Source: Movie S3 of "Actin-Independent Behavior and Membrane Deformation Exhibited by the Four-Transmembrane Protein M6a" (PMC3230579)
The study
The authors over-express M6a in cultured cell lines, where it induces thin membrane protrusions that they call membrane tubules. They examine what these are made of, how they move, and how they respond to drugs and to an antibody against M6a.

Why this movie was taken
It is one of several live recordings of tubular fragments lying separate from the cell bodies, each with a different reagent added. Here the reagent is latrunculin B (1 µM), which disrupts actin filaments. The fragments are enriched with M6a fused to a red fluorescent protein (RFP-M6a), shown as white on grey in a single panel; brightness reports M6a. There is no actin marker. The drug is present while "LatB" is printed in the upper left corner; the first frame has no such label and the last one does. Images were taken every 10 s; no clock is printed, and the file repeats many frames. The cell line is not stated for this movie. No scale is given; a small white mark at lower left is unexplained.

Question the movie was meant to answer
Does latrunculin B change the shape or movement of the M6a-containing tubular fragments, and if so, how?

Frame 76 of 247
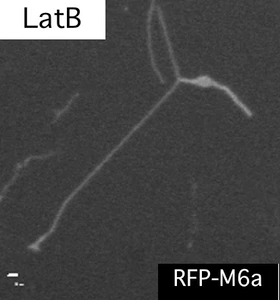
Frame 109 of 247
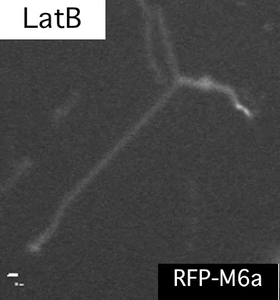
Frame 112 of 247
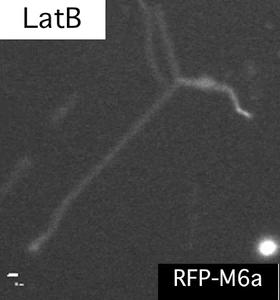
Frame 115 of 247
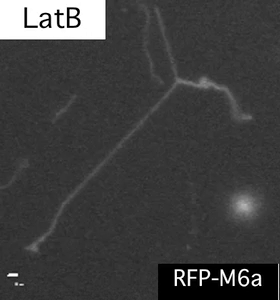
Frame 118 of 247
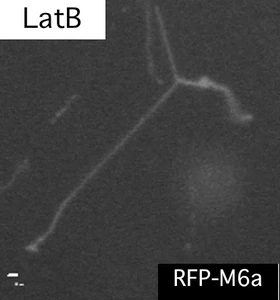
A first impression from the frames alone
An almost rigid arm segment becomes flexible in latrunculin B and then flips between a hook and a slant. Before the drug this segment hardly changes apart from its spur. It is smooth at 76-92, kinks at about 95-99, is a sharp L at 106, and later alternates between an outward hook (176, 193, 218) and a slant (160, 183, 225, 247), while its tip barely shifts. Similar shapes recur, which suggests slack membrane held at two points with two favoured bends. The delayed onset fits loss of an internal stiffener, which would be a real drug effect hidden by the overall stability. A lost contact, flow or simple ageing would fit as well.

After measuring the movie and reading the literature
A pinned membrane tube works loose and flaps
In one film a stretch of thin membrane tube that lay still began to flap between its two held ends after an actin drug was added, but another tube there had done the same before the drug and most stayed still, so a drug effect is not shown.

What cannot be tested comes first. There is no untreated record of equal length, no actin marker and one movie, with about 130 s before the drug. A second segment also loosened in the drug.

The arm really changes. Its middle moves by under 2 px before latrunculin and stays nearly as still for 17 usable images in it. From frames 94-97 it leaves its line, is a sharp L by 103-106, and then wanders by about 10 px to either side while its tip stays nearly in place. The long shaft in the same images moves by at most 3.2 px at the sites measured, so this is neither drift nor focus. The segment is slack and held at both ends, as the first reader said.

It does not clearly flip between two states. Positions fill the whole range, one Gaussian fits as well as two, and the order is a slow wander: inward, near the chord, outward, mixed. Blur in most exposures leaves fast flipping formally open. A hook and an L are the opposite bends of a slack tube with fixed ends.

Is it latrunculin? Of 8 segments followed, 1 loosened before the drug: the left filament, still at frames 1-7, swings over about 20 px from frame 10, with opposite kinks at 25 and 28. Of the 7 still held when the drug came, 5 stayed held for about 690 s and 2 loosened: this arm and, at 112-124, the lower end of the upper-left tube. Events per unit time are no higher in the drug, though three events have little power. Undrugged tubules in S2 and S4 swing as widely beside still stretches. So drug is not needed for loosening or for the motion.

Against this reading, both in-drug events fall about 180-270 s after the label and none later. That suits a delayed drug effect; cell filopodia retract by 200 s in the same dose. It also suits a passing disturbance: specks pass close to the arm at 85-97, and a bright body crosses at 112-121. Steps of the two loose segments correlate weakly, which hints at flow.

The source paper reports random motion of such fragments, even after fixation, and resistance to latrunculin, but not single stretches coming loose. Passive transverse motion of soft membrane tubes is known from the ER.

Seen: one arm loosened, in company with one segment before the drug and one after. Inferred: a failed hold on the substrate, about 75%. Untested: what released it, and where the slack came from; the spur had vanished by 73 and the bulb dims, but a brightness jump spoils that measurement. A drug effect on a minority of stretches stays possible; I give it 12-15%.

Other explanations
Loss of a residual actin stiffener or actin-linked hold by latrunculin, about 15%. For: two segments loosened within about 90 s of each other, about 180-270 s after the label; Fig 6D shows cell filopodia retracting by 200 s in 1 uM of the drug, a similar delay; a few actin-like filaments occur in some tubules (Fig 2C). Against: the left filament needed no drug, 5 of 7 segments stayed held, the arm was still for 17 usable images in the drug, and distal tubules scarcely label with phalloidin (Fig 1).

Flow or a passing body as trigger, about 25% (may be the cause of unpinning). For: specks pass close to the arm at 85-97 and a bright body crosses the field at 112-121, as the second segment loosens; weak shared step motion. Against: no contact is seen, the arm moved before the bright body came, and it kept moving for about 7 min after.

Slack fed by the absorbed spur or the bulb, about 20% as contributor. For: spur gone at 73, path later longer, bulb signal relative to shaft 84, then 68, then 55. Against: the bulb's raw drop coincides with a brightness and focus jump at 112-115, a second normalisation failed, and the arm stayed straight for about 7 images after the spur went.

Light damage or ageing, about 10% as contributor; untested.

Two favoured bends, about 10%: positions form no two groups.

Drift, focus or compression, under 3%: the shaft is still in the same images.

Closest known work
PMC3230579 (source, opened): nearest. Same tubules, free random motion independent of actin and energy. Left as new: only the record that held stretches come loose at separate times, one before and two after the drug.
PMC5705721 (opened by keyword): ER tubules behave as semi-flexible fibres with passive transverse fluctuations under tension, persistence length about 3 um. Same physics; different organelle, and no population free of tension was found.
PMC11900186 and PMC9950420 (opened by keyword): retraction-fibre tubules and bulges set by membrane tension; related to the bulb and slack idea. The passages found do not cover loosening or latrunculin.
PMC8960877 (abstract only): filopodia buckle and coil by an active actin core; different mechanism.
PMC7614533 (abstract only): latrunculin B and membrane fluctuations in whole cells.

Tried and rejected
Two-group test of mid-arm position: no support. Twin peaks within exposures: none clear. Membrane transfer from spur and bulb to arm: inconclusive because of the focus and brightness jump at 112-115 and a failed shaft normaliser. Shared drive of the two loosened segments: positions uncorrelated, step changes weakly correlated in 1 of 6 tests. More events per time in the drug: not seen, low power. Frame 118 left out because a bright body spoils the background. One S2 line was badly placed and gave no signal. My earlier statement that the arm moved for over 20 min after the specks left was wrong; it is about 7 min.

